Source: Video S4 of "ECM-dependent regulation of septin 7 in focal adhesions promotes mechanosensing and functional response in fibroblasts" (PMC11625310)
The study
The authors use mouse embryonic fibroblasts (MEFs) to ask how the septin Sept-7 relates to focal adhesions (FAs), the integrin-based sites that link the extracellular matrix to the cytoskeleton. They separate perinuclear FAs (connected to ventral actin stress fibres beneath the nucleus) from peripheral FAs (closer to the cell edge).

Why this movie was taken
It is the Sept-7 knockdown half of a pair; the other movie shows a non-targeting siRNA control. The MEF was treated with Sept-7 siRNA for 48 h and expresses paxillin-mCherry, which marks FAs. The related measurements used dishes coated with 10 µg/mL fibronectin. Live TIRF microscopy shows only the cell surface next to the glass. Grey scale is inverted: darker means more paxillin. Left: whole cell. Right: enlarged inset of the perinuclear region. One image every 10 s for 20 min; clock in min:s. No scale bar is given.

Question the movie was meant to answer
In a Sept-7 knockdown cell, how do perinuclear and peripheral FAs behave over time, in formation, growth and lifetime?

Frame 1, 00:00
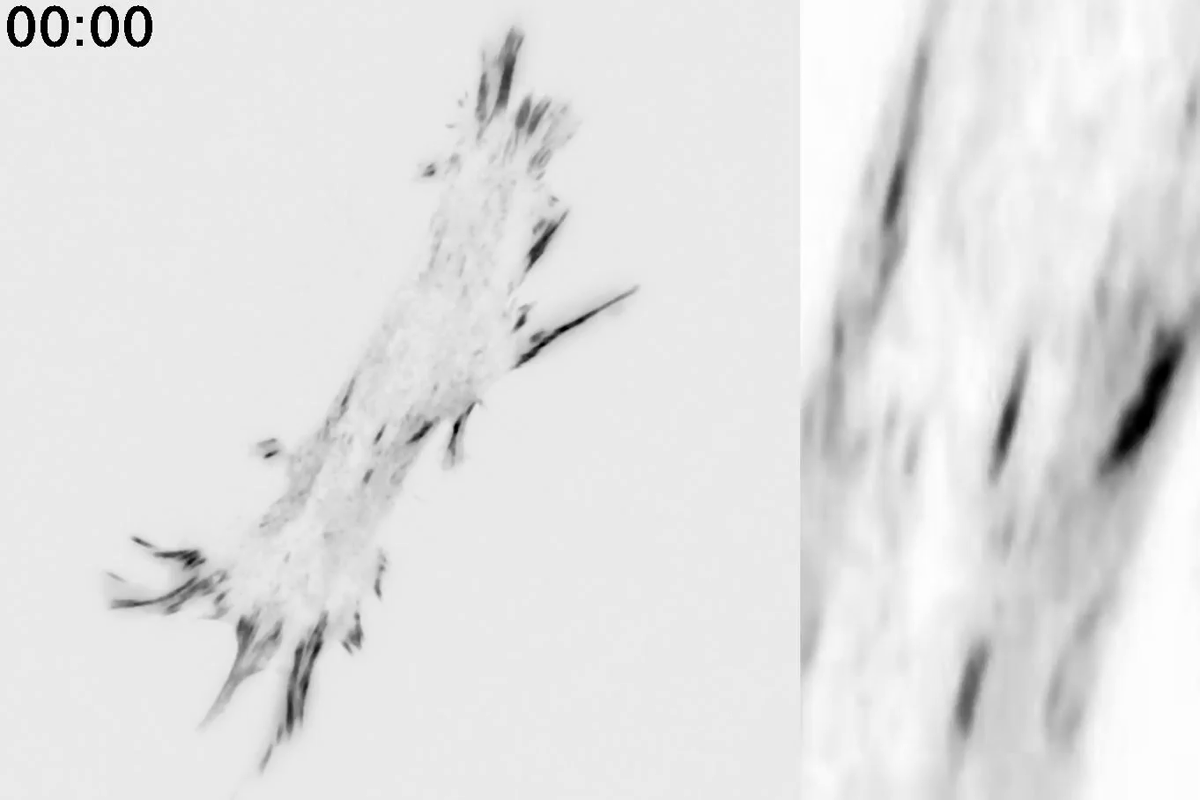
This fibroblast grips its fibronectin-coated dish through focal adhesions, where integrins bind the matrix outside and a layer of adaptor proteins, including paxillin, couples them to actin inside. In fibroblasts generally, small adhesions form near the advancing edge. Those that engage actin under myosin pull mature and elongate along the line of force, and the rest turn over within minutes. Beneath the nucleus, adhesions depend instead on ventral stress fibres. Septins are filament-forming GTPases that can associate with actin bundles, so losing Sept-7 could change how adhesions in either place form, grow or persist.

At the start, the knockdown cell is spindle-shaped and still well anchored. Its paxillin is concentrated in long adhesions at both ends and in narrow side extensions, each roughly in line with its extension, which suggests they bear tension. The central ventral surface is sparser: mostly faint paxillin, with two slim, separate adhesions in its interior, both parallel to the cell's long axis and so probably tied to stress fibres. The densest adhesion in the inset lies at the cell's flank, so it may behave more like a peripheral one. Knockdown has therefore not abolished either class here, but one frame cannot show whether perinuclear adhesions are fewer than in the control, or how long they last.

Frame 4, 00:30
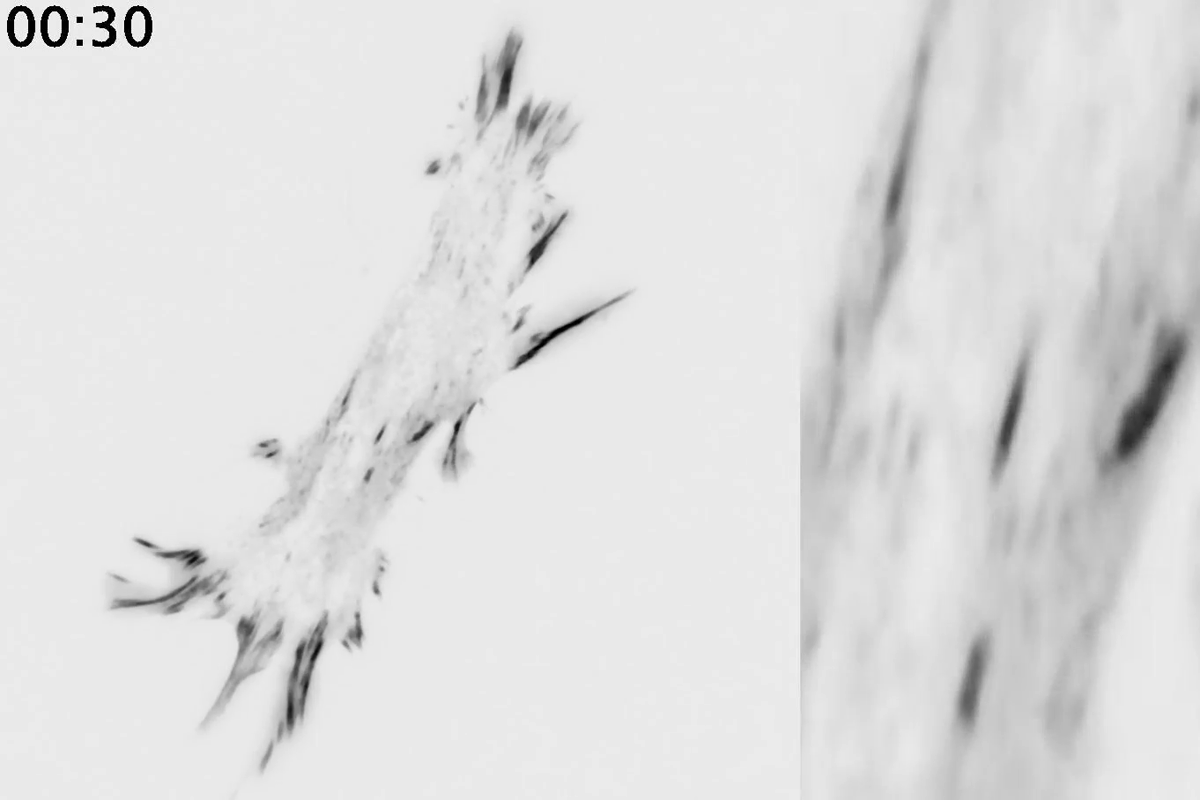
The cell's anchorage barely changes over these 30 s, as expected if its large adhesions are mature: their components can exchange within seconds while the structure persists for minutes. Both interior adhesions beneath the cell keep their position, length and alignment with its long axis, so neither is visibly sliding, growing or disassembling. The inset looks paler overall after the first image, including the space outside the cell, so this is a display change and not paxillin loss from the flank adhesion.

The small changes are at the edge. The long side extension shortens very slightly at its tip, and a small adhesion on the opposite flank near the upper end becomes more compact and shifts inward, probably as contractile pull draws in weakly held membrane. A short extension beside the flank adhesion gains faint paxillin around its tip, perhaps a small protrusion. Half a minute is too short to judge how Sept-7 loss affects adhesion lifetime.

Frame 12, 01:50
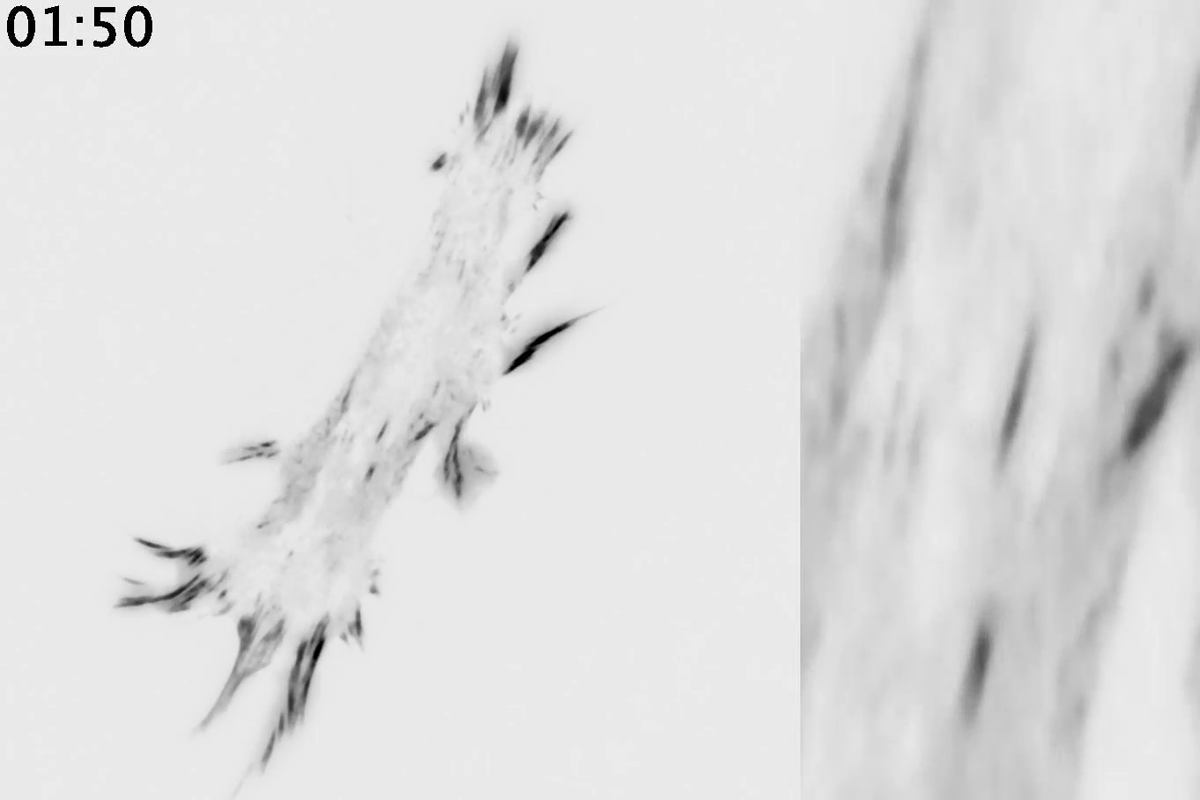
The cell is now remodelling its edge faster than its interior, extending in some places while retracting in others. The short extension beside the flank adhesion spreads a growing fan of faint paxillin around its tip, confirming the earlier hint of protrusion. This is probably a thin, actin-driven lamella whose adhesions have not yet matured. On the opposite flank, a small side process lengthens outward and carries streak-like adhesions with it.

The long side extension meanwhile retracts steadily. Its tip withdraws and the inner end of its adhesion slides slightly toward the cell body, so contraction is probably pulling on a weakening grip rather than the adhesion simply dissolving in place.

Under the cell, both interior adhesions persist in place, but the upper one becomes thinner and paler, suggesting gradual paxillin loss; some bleaching could contribute. The flank adhesion also narrows, while a small paxillin spot sharpens just above it. So far Sept-7 knockdown permits active peripheral remodelling, and no perinuclear adhesion has yet completed its lifetime.

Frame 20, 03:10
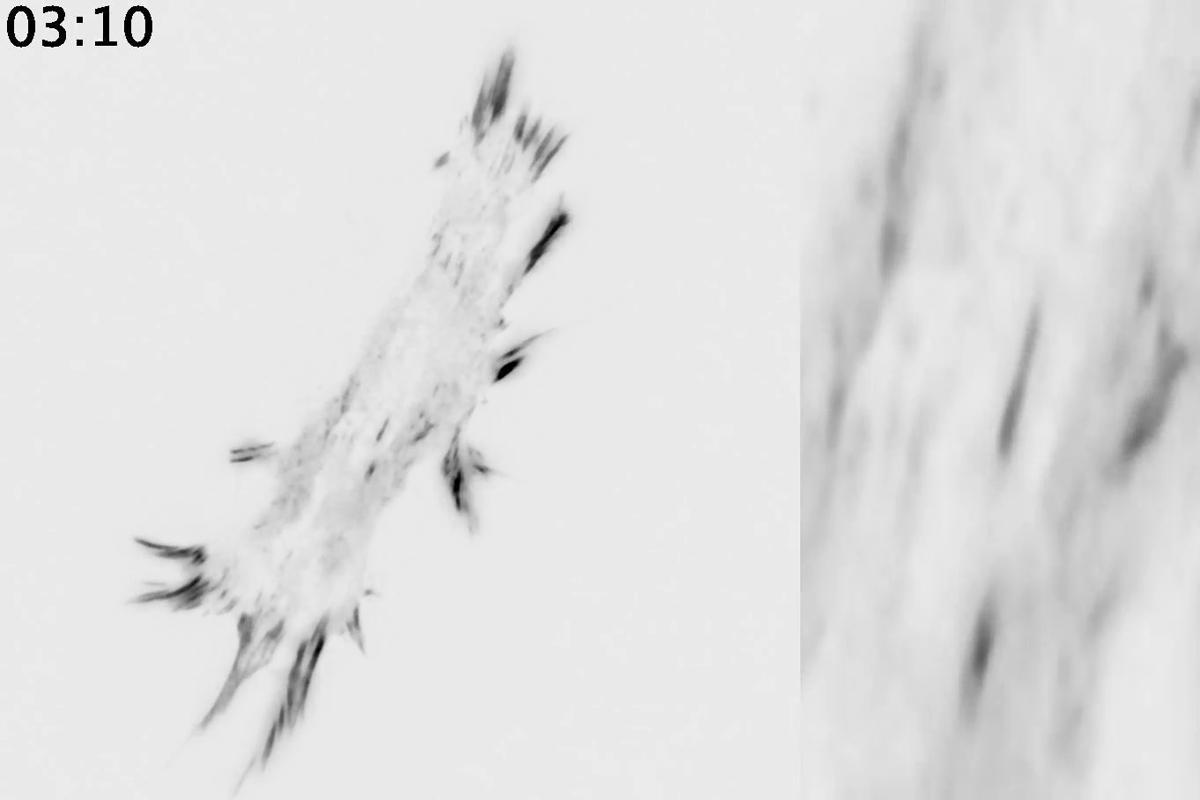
The knockdown cell is now pulling in several of its processes while keeping its interior anchorage. The long side extension withdraws furthest: its single adhesion separates into a dense, compact inner piece, which slides toward the cell body, and a fainter outer strand that trails to the shrinking tip. Contractile pull is probably shearing the adhesion and gathering its paxillin inward as the outer grip fails. By contrast, the adhesion in the next extension up thickens at its outer end, so loss of grip is local.

The fan on the short extension proves transient. Most of its thin sheet draws in, leaving one pale outer tongue, while paxillin condenses into dense, narrow streaks at two points. Those contacts probably engaged actin as the unsupported membrane withdrew.

Beneath the cell, both slim adhesions remain. The upper one stretches along the cell's axis to nearly twice its starting length, but its peak paxillin has fallen by about 40%, so it is thinning out rather than growing stronger. The lower one holds its paxillin. The flank adhesion becomes paler and more diffuse, and the adhesion along the opposite edge has also lost about half its contrast. Sept-7 knockdown thus has not prevented the two interior adhesions from persisting for three minutes, although several contacts around them are already weakening.

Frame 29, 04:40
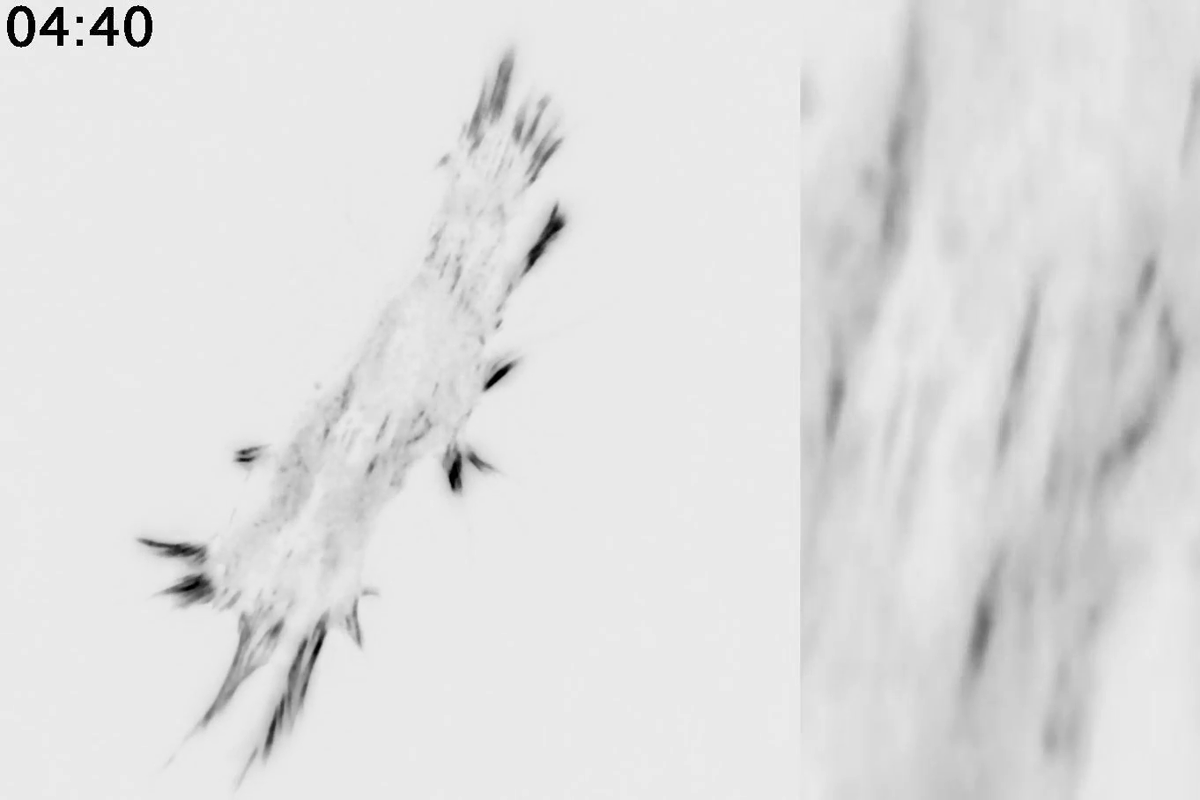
The knockdown cell continues to retract its processes while its ventral adhesions remodel. The long side extension loses its faint outer strand, leaving only a thin trace, probably a retraction fibre, while the compact inner adhesion slides further toward the body. The short extension's pale tongue withdraws too, leaving a very faint thread, and its streaks shorten into two dense adhesions. At the cell's lower end, one process likewise draws its spread streaks into a dense cluster. On the opposite flank, the small process reverses its earlier growth, and its paired streaks shorten into a compact adhesion. Paxillin that gathers as processes shorten suggests contractile pull outrunning outer grip, rather than simple adhesion disassembly.

Beneath the cell, the upper slim adhesion keeps losing paxillin while staying long and thin; the lower one remains, slightly paler. The flank adhesion thins into a curved strand, while the spot above it elongates into a short streak. Another adhesion near the opposite flank gains paxillin, so assembly beneath the body is still possible after knockdown. The faint parallel streaks beside it have been there since the start and have lost contrast, so they are weak contacts along probable stress fibres rather than new ones.

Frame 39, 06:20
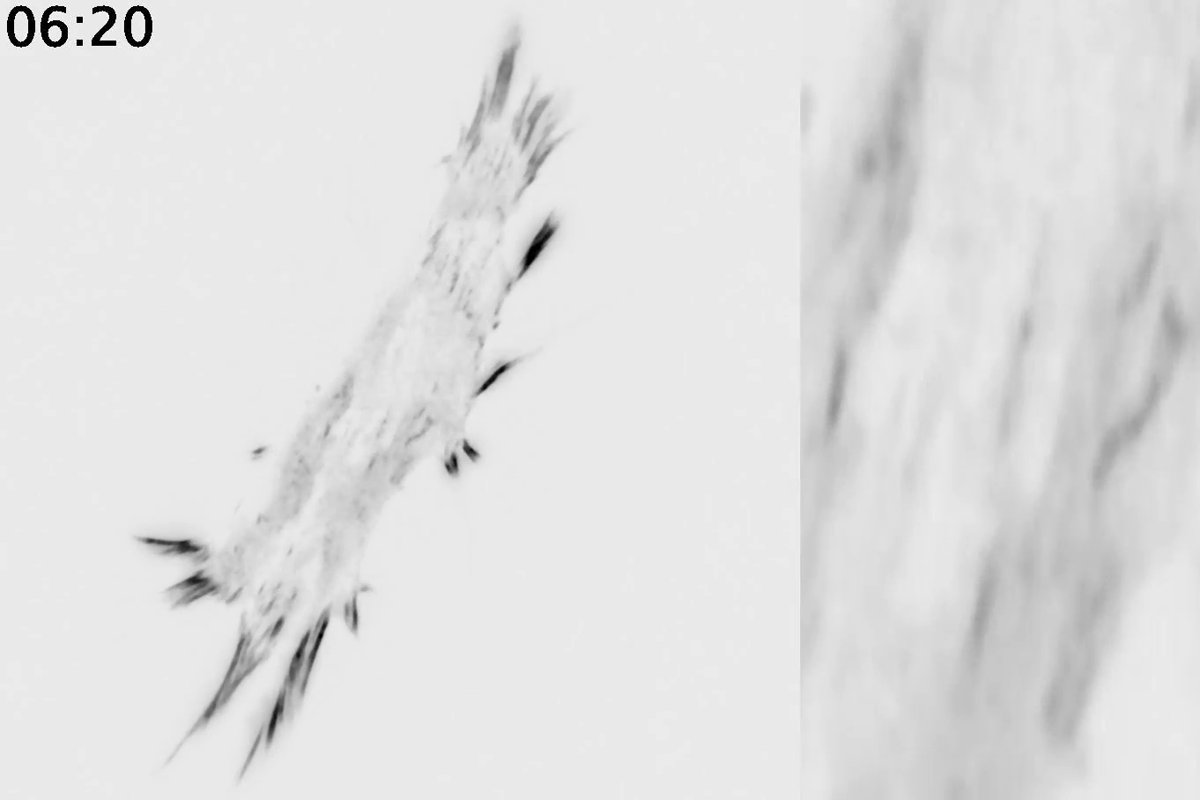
The knockdown cell is now disassembling adhesions both beneath its body and in its short processes, though not uniformly. Both slim interior adhesions steadily lose paxillin, leaving the upper one a faint line and the lower one much paler. They fade roughly in place, so turnover is a better explanation than sliding. The adhesion near the opposite flank stays distinct, so bleaching alone is unlikely. The weak parallel streaks beside it fade further without ever maturing. A diffuse streak lengthens near the lower flank, while the curved flank adhesion persists.

At the periphery, the opposite-flank process shrinks from paired streaks to a small remnant, and the short extension's adhesions shrink and pale. The retracting side extension's adhesion instead narrows and stretches, its inner end edging inward, as expected under continued pull. Slender tips lengthen slightly at the cell's upper end. Adhesion lifetime therefore varies widely within each region; only the control can show what knockdown changes.

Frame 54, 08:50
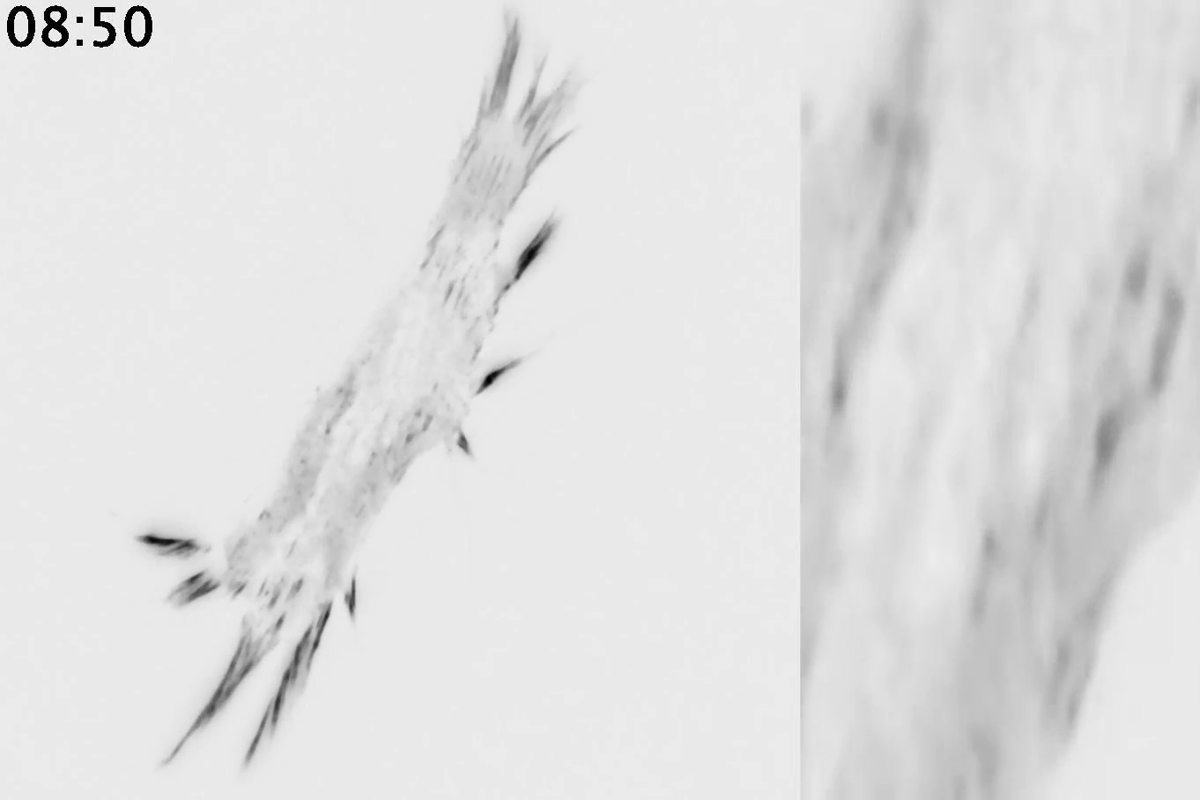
The knockdown cell has nearly dismantled both slim adhesions beneath its body. The upper one fades almost into the background and the lower shrinks to a faint spot near its upper end. Both existed at the start, so about eight to nine minutes is only a minimum lifetime. Nearby adhesions gain paxillin during the same interval, so bleaching cannot explain the loss.

The flank adhesion reorganises instead of simply fading. Its lower end condenses first, then the link to the upper strand thins and breaks, leaving two pieces, and the lower begins to pale by the end. The streak above and the opposite-flank adhesion also become compact. With the adjacent edge drawing inward, uneven tension probably splits the adhesion while paxillin gathers where grip remains.

The opposite-flank process loses its remnant, and the short extension drops from two adhesions to one. The upper tips advance with their elongated adhesions, so assembly continues at that end while the sides release.

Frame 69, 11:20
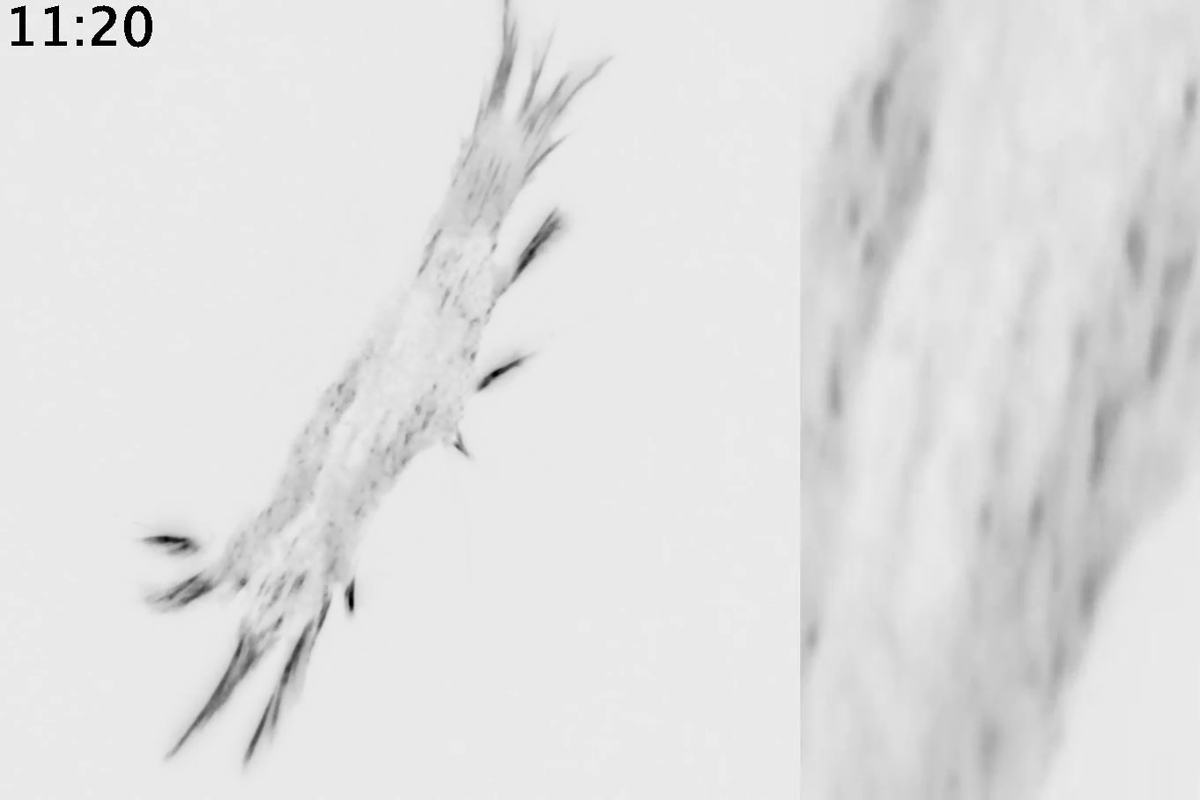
The knockdown cell now assembles small adhesions along the flanks of its body while its central ventral surface stays sparse. The upper interior adhesion remains almost lost and the lower persists only as a faint spot, but a second spot beside it gains paxillin. From about 10:30, several discrete spots emerge along the opposite flank where paxillin had been diffuse. They are probably new or regrouping contacts, so assembly beneath the body continues without Sept-7, although none has yet become a long adhesion.

The lower piece of the split flank adhesion pales until about 10:00, then regains paxillin and elongates along the cell's axis. Its earlier fading was therefore not terminal; renewed tension along attached actin may have reinforced it.

At the periphery, the upper tips keep advancing, and one process near the lower end extends outward while the adhesion beside it shortens. The long side extension's adhesion stretches outward along its thin trace, suggesting its retraction has stalled, while the short extension's adhesion thins further.

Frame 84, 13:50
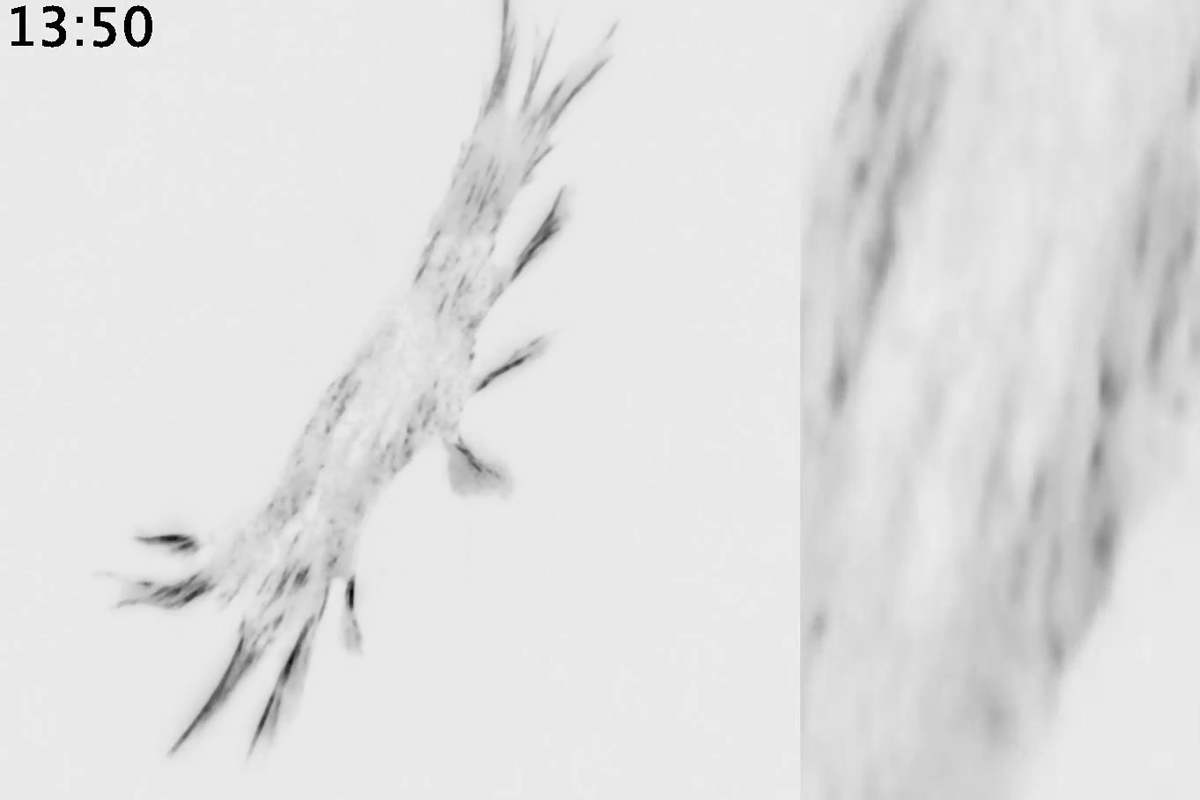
The knockdown cell switches its side processes from retraction back to protrusion. The short extension spreads a second thin sheet from about 12:10, broader than the fan that collapsed earlier. Its narrow adhesion lengthens into the sheet, and faint paxillin lines the outer rim. A similar sheet emerges from about 12:40 beside the compact adhesion near the cell's lower end. Both are probably driven by branched actin growth, with early contacts at their fronts. The long side extension also re-extends, its adhesion lengthening and paling outward, so its stall has become a reversal.

Beneath the body, paxillin along the flank regroups into a row of three dense foci, probably along a shared actin bundle, while a neighbouring adhesion above fades. Along the opposite flank, one spot persists and a streak above it lengthens late, so some contacts there are maturing. Of the paired interior spots, one nearly disappears and the other remains slender. Perinuclear assembly therefore continues after knockdown, but mainly toward the flanks.

